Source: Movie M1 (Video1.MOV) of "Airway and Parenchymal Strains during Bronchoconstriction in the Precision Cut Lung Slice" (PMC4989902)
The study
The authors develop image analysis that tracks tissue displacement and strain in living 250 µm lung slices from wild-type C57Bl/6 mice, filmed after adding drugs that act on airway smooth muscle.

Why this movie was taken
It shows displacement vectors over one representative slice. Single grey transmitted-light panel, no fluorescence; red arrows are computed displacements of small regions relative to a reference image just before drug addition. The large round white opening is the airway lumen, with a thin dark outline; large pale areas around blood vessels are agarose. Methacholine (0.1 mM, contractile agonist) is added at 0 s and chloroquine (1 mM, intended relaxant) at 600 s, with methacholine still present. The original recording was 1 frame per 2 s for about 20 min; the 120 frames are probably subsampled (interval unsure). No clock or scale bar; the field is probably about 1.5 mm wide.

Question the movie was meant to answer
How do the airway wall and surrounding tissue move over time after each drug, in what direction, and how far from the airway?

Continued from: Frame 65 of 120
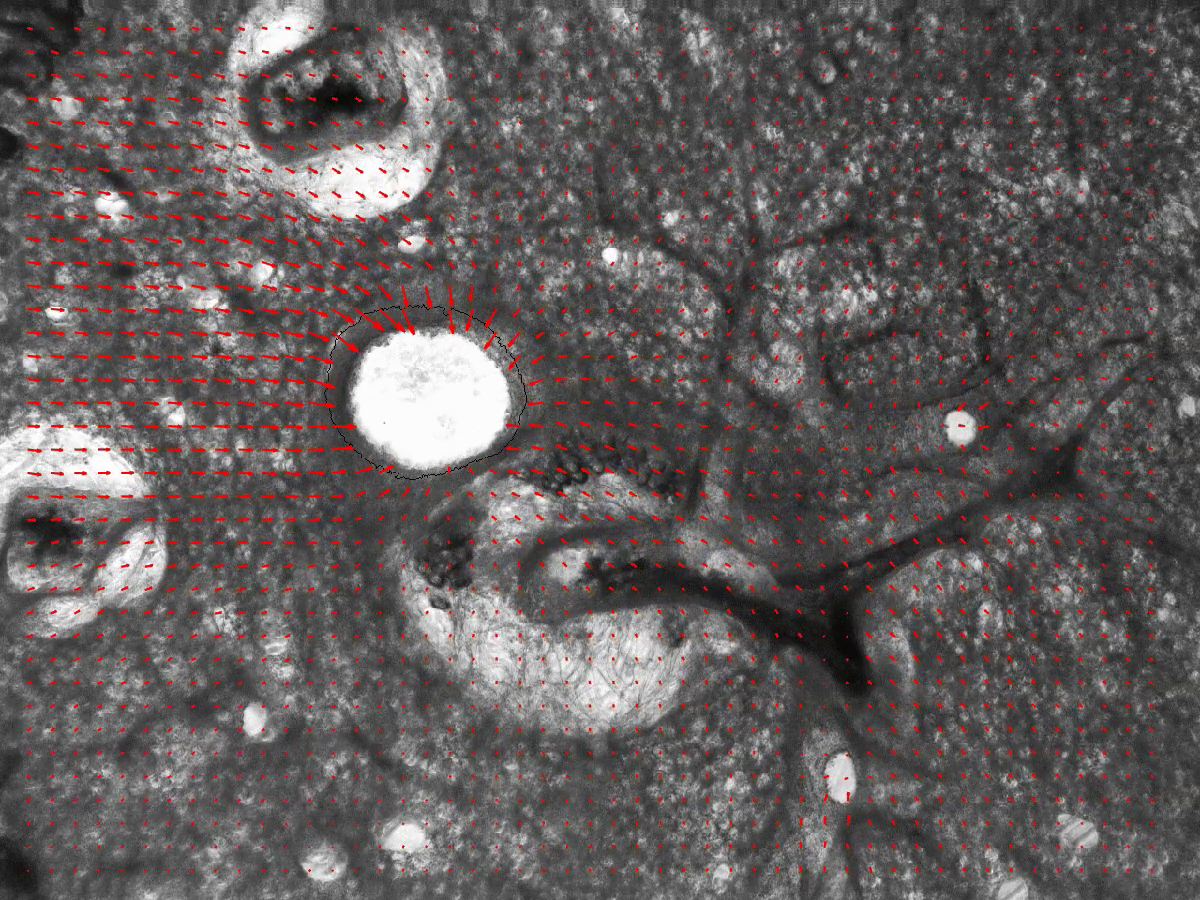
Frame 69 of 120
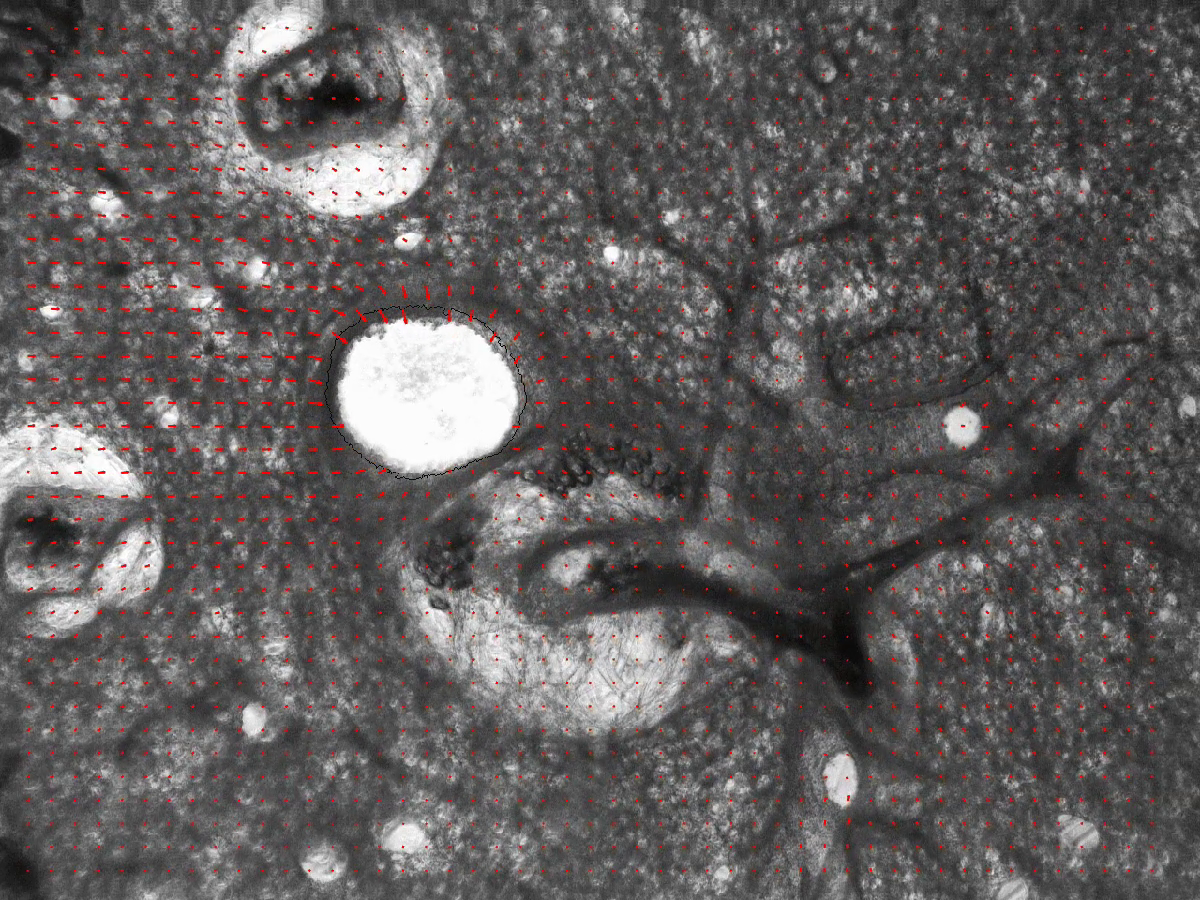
The airway smooth muscle goes on relaxing, but reopening is slowing: lost lumen area falls from about 36% to just under 20%, with about two-thirds of that gain made by frame 67 and smaller steps after. The two small openings slow too, with losses now below 30%. Slowing is expected as the septa unload, because each step of recoil leaves less elastic pull to lengthen the ring. Residual cross-bridges could also resist, since methacholine is still present and chloroquine may not have fully reached or silenced every cell.

Recovery is uneven. The wall beside the large cuff is almost back at its starting edge, and the wall toward the branching vessel is about 8 µm short, with nearby parenchyma displaced by about 5 µm. The walls facing the upper vessel and on the mobile side lag most, about 16-18 µm short, so muscle there may keep more tone or its tethers may pull back more weakly.

On the mobile side, arrows shorten to little more than half and become similar in length across a wide area, about 10-12 µm. The difference between near and distant tissue has thus mostly gone: the stretch within this region is largely relieved, supporting elastic coupling, while the region as a whole remains shifted. Slow viscoelastic recovery or slight slice drift could explain what remains.

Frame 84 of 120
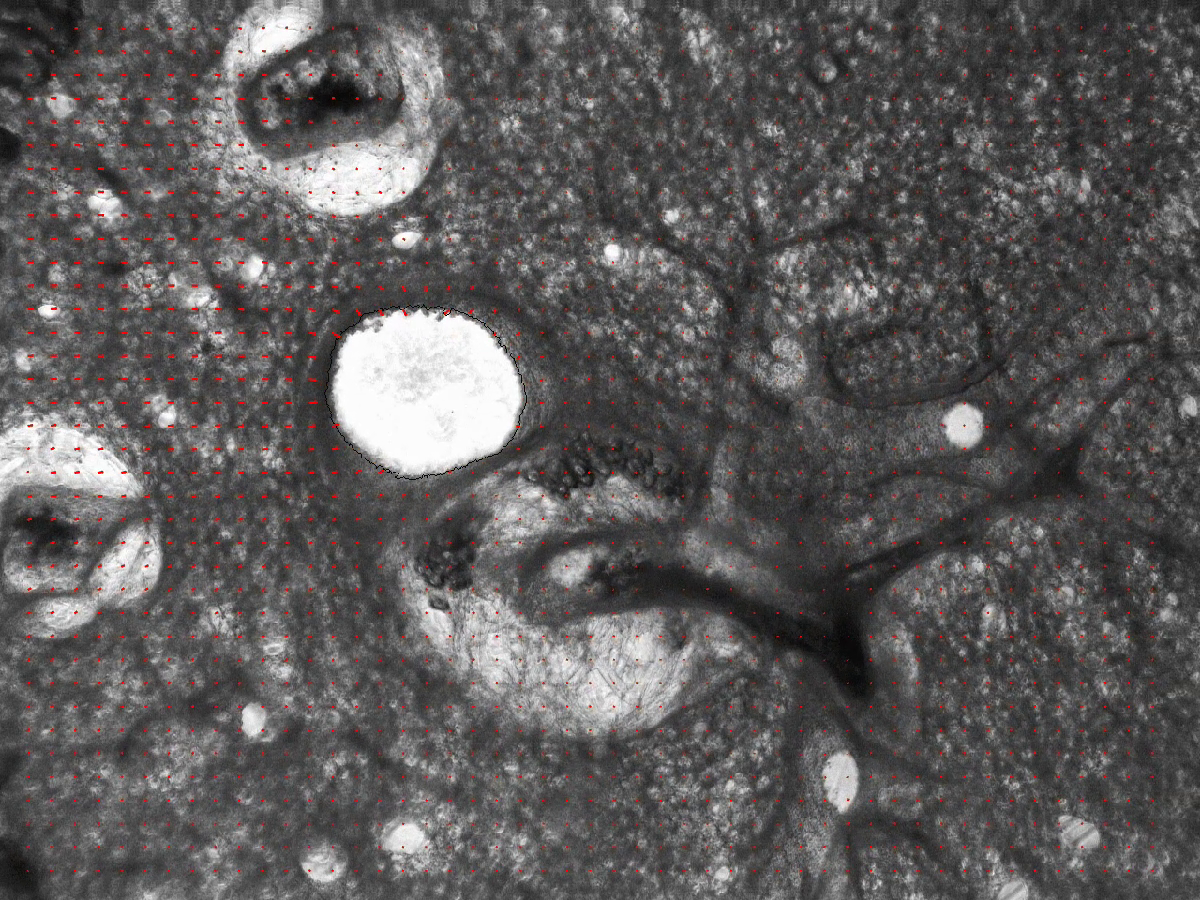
The airway smooth muscle has lost most of its net shortening, and the lumen is close to its resting size. Lost area falls from roughly 20% to about 10%, mostly by frame 77, with very little gain afterward; the two small openings have recovered to within about 15%. Because methacholine is still present, chloroquine has probably suppressed most contractile signalling, leaving few force-bearing cross-bridges; the slow end fits septal recoil running out as the ring nears its resting length.

The walls facing the upper vessel and on the mobile side, the laggards at frame 69, recover by about 7-9 µm but remain about 9 µm short, while the cuff-side wall is back within about 1 µm. Much of their delay therefore reflected slower relaxation or recoil. Short arrows persist at one corner, where the epithelial edge looks ragged.

On the mobile side, alveolar tissue also moves back, but short, nearly parallel arrows of about 7 µm remain from near the wall to the field's edge. The wall there is displaced by a similar distance, so part of the remaining narrowing may be wall carried with shifted tissue. Slight residual tone is also possible, as the separate small openings are not fully open either. Slow viscoelastic recovery, slight slice drift or a structure outside the field could hold the tissue.

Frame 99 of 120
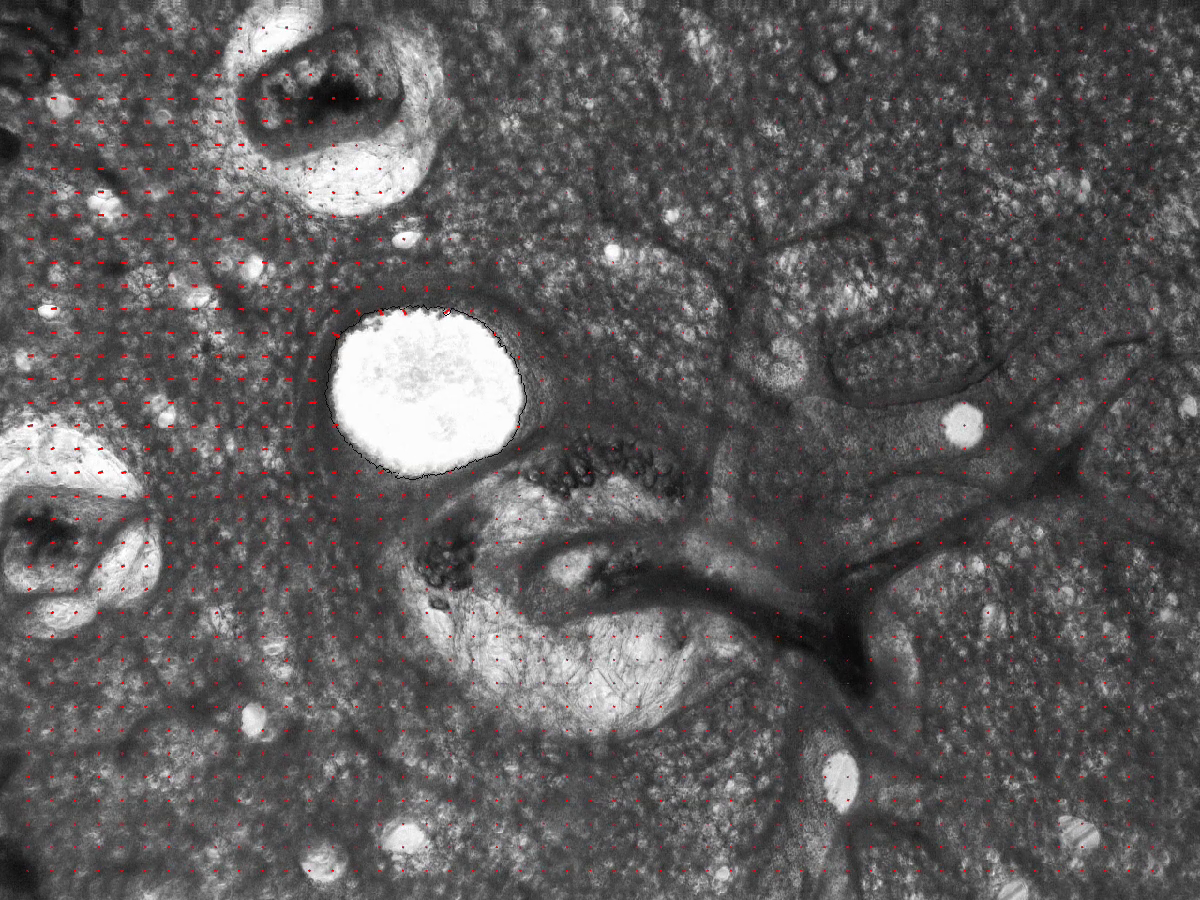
The airway smooth muscle stays relaxed, and the ring has almost settled at its resting size. Lumen area changes by no more than a few percent, with the ragged wall facing the upper vessel filling out slightly toward its starting edge. No re-narrowing or twitching appears, although methacholine should still be present. Chloroquine's block is therefore sustained over this interval, probably because calcium signalling stays too low to rebuild cross-bridge force.

On the mobile side, the alveolar tissue keeps a short, nearly parallel displacement that hardly shrinks over these fifteen frames, while tissue around the branching vessel shows almost none. This weakens my suggestion of slow viscoelastic recovery, which should still be shortening the arrows unless it is very slow. Continuous drift also fits poorly, because it should change them steadily. A small lasting shift is more likely, perhaps from tissue that slid during contraction and did not slide fully back, or from a pull outside the field that persists.

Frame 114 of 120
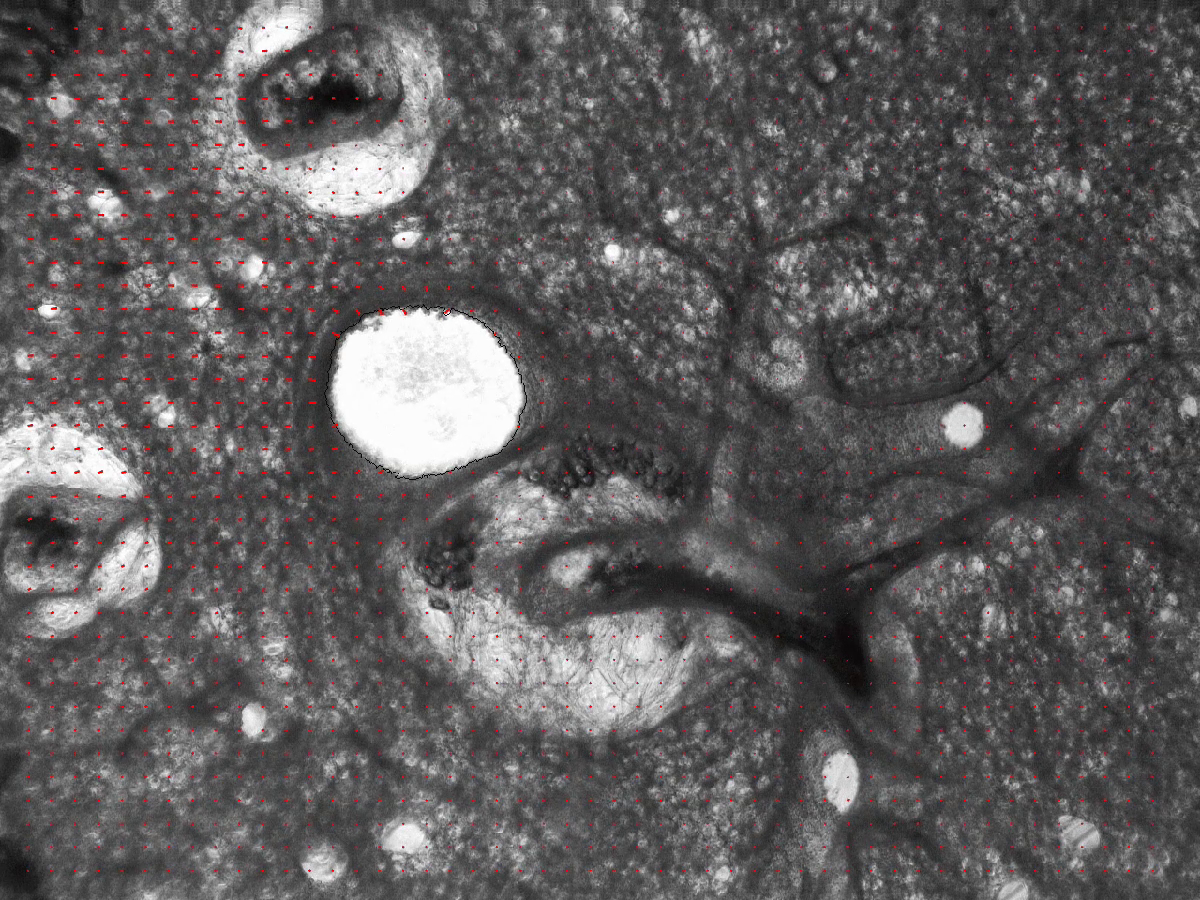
The airway smooth muscle stays relaxed and the system does not visibly change: the lumen holds within a percent or two of its frame 99 size, with no re-narrowing or twitching. If frames are about 10 s apart, chloroquine has now countered methacholine for roughly 500 s, so the block shows no sign of fading. Underneath, calcium signalling probably remains too weak to rebuild much cross-bridge force, though only the lack of shortening is visible.

The lumen has settled about 7% short of its starting area rather than overshooting it. The lack of overshoot suggests the muscle carried little tone before methacholine, but only weakly, because slight residual tone or a lasting tissue shift could hide it. At frame 84 I spoke of the ring nearing its resting length; that length is better seen as a balance between wall and septal tethers, which may still carry some tension.

On the mobile side, the alveolar tissue keeps its short, nearly parallel displacement of about 7 µm, unchanged within what I can resolve, and the wall there stays a similar distance from its starting edge. That further favours a small lasting shift over ongoing recoil or drift, but its cause remains open.

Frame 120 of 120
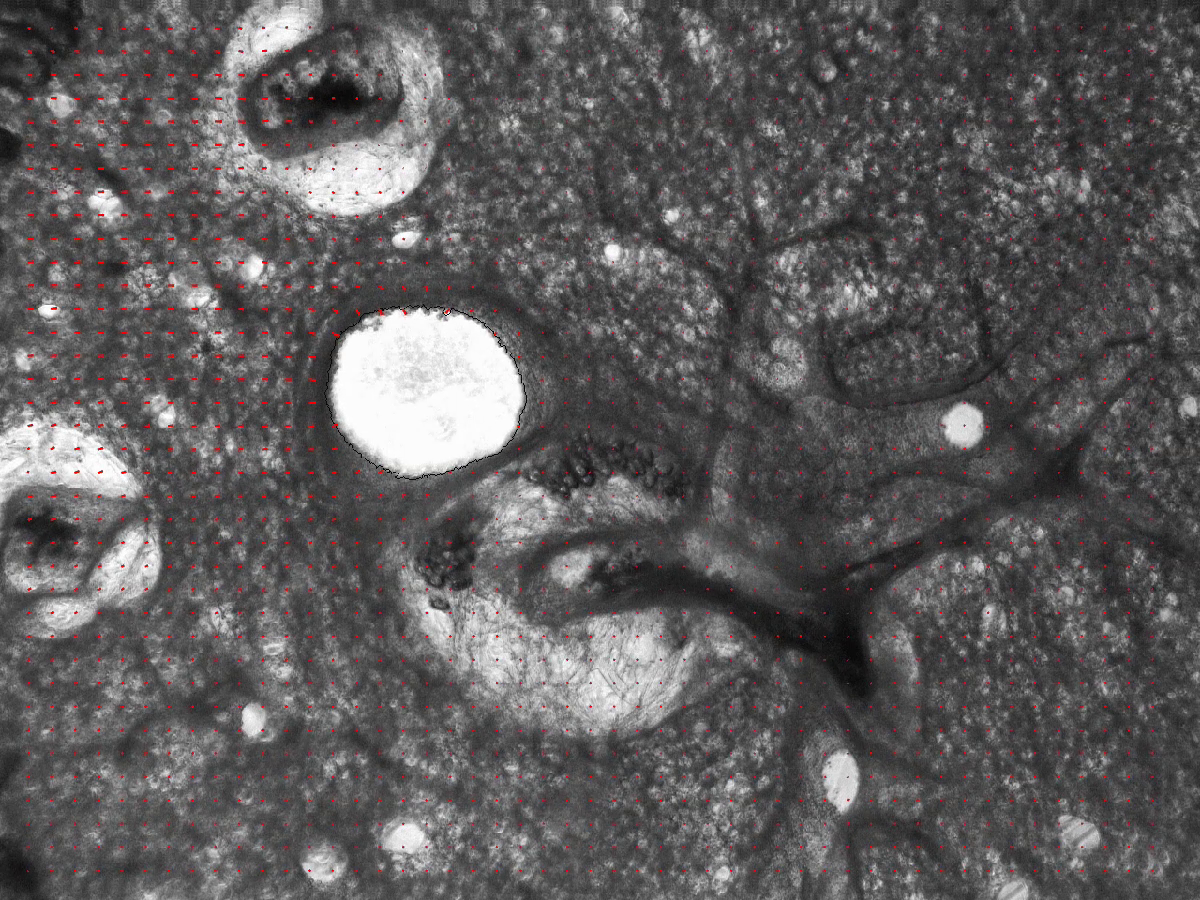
The airway smooth muscle ends the movie relaxed, and nothing visibly changes over these last six frames: the lumen keeps its near-resting size, still about 7% short, and the tissue around it stays still. Net force therefore remains too low to shorten the ring much, with methacholine presumably still present. I have read this as a sustained chloroquine block of calcium signalling, but stillness alone cannot separate that from muscle that can no longer contract, for example through drug toxicity. In mouse slices given lower doses, airways contracted to methacholine again after chloroquine was washed out (PMC3995634); the same washout and rechallenge would test it here.

The parenchyma has largely returned with the airway, so most of its deformation was recoverable. The short, nearly parallel displacement on the mobile side persists unchanged, still fitting a small lasting shift of unknown cause. Across the whole response, the pull spread several lumen diameters but unevenly, strongest along the axis joining the mobile side, the airway and the smaller openings by the branching vessel. Local attachments and contraction of those smaller airways, as well as distance from the main airway, probably determine how far the tissue moves.

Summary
Airway smooth muscle pulls against elastic alveolar septa, so lumen size shows the balance between muscle force and tethering load. Assuming about 10 s per frame, the tissue rests until about frame 8 (~80 s). The muscle then shortens quickly, removing about 47% of lumen area by frame 17-20 (~3 min). Two smaller openings beside the branching vessel, probably small airways, narrow with it. From other work, methacholine does this through M3 receptors, calcium and myosin phosphorylation. A slow creep follows, to roughly 60% loss, and flattens by about frame 58; actomyosin cycling and septal stress relaxation could both contribute. At frame 61 (~10 min) the whole field is nudged by about 1 µm, probably as chloroquine is added, and from frame 63 all three openings widen. Most of the recovery comes by frame 69; about 10% of area is missing at frame 84 and about 7% at frame 120, with methacholine presumably still present. Septal recoil probably drives this as contractile signalling falls. The frames show mechanics only; calcium and myosin states are inferred.

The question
The movie answers this well for one slice. The paper's displacement map of the same slice supports a field near 1.5 mm. After methacholine (frames 9-62), the wall moves inward unevenly: about 54-60 µm facing the upper vessel and on the mobile side, 40 µm toward the branching vessel, and 20 µm beside the large cuff. Parenchyma moves toward the airway over several lumen diameters, mainly along one axis. On the mobile side it moves about 38 µm near the wall and still about 26 µm near the field's edge. Toward the branching vessel it moves about 30 µm at 100 µm from the wall and 8 µm near the far edge; beyond the cuff it moves 6-9 µm. After chloroquine (frames 63-84), wall and tissue reverse together, leaving a small offset. The outer limit on the mobile side lies beyond the field, timing is estimated, flat arrows miss out-of-plane motion, and one slice has no vehicle control.

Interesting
First, the airway does not contract alone. The small openings lose about 75% and 50% of their area by frame 60, in step with the main lumen, and the paper's strain map shows a band of compression joining the airway to the region around one of them. Their pull may explain why tissue moves mostly along that axis. I am confident of the timing, less of their identity. Muscle labelling, or cutting the tissue between them and the airway, would test it.

Second, the mobile-side tissue keeps a roughly 7 µm displacement from frame 84 to 120, nearly uniform across that region, and the adjoining wall stays about as far from its starting edge. It may reflect slippage, a lasting change in the matrix or slight residual tone. I am fairly sure it persists, and whole-field drift does not explain it because other regions are nearly back. Repeated contraction cycles, with beads on the dish as a fixed reference, would separate the causes.

Third, the epithelial edge facing the upper vessel looks more ragged after reopening (frames 84 and 120) than at rest, although a small clump already sat there in frame 1. Compression may loosen epithelial cells, or chloroquine may injure them; focus could also contribute. My confidence is low. Viability dye and membrane labelling, with a washout group and a chloroquine-only group, would test this.

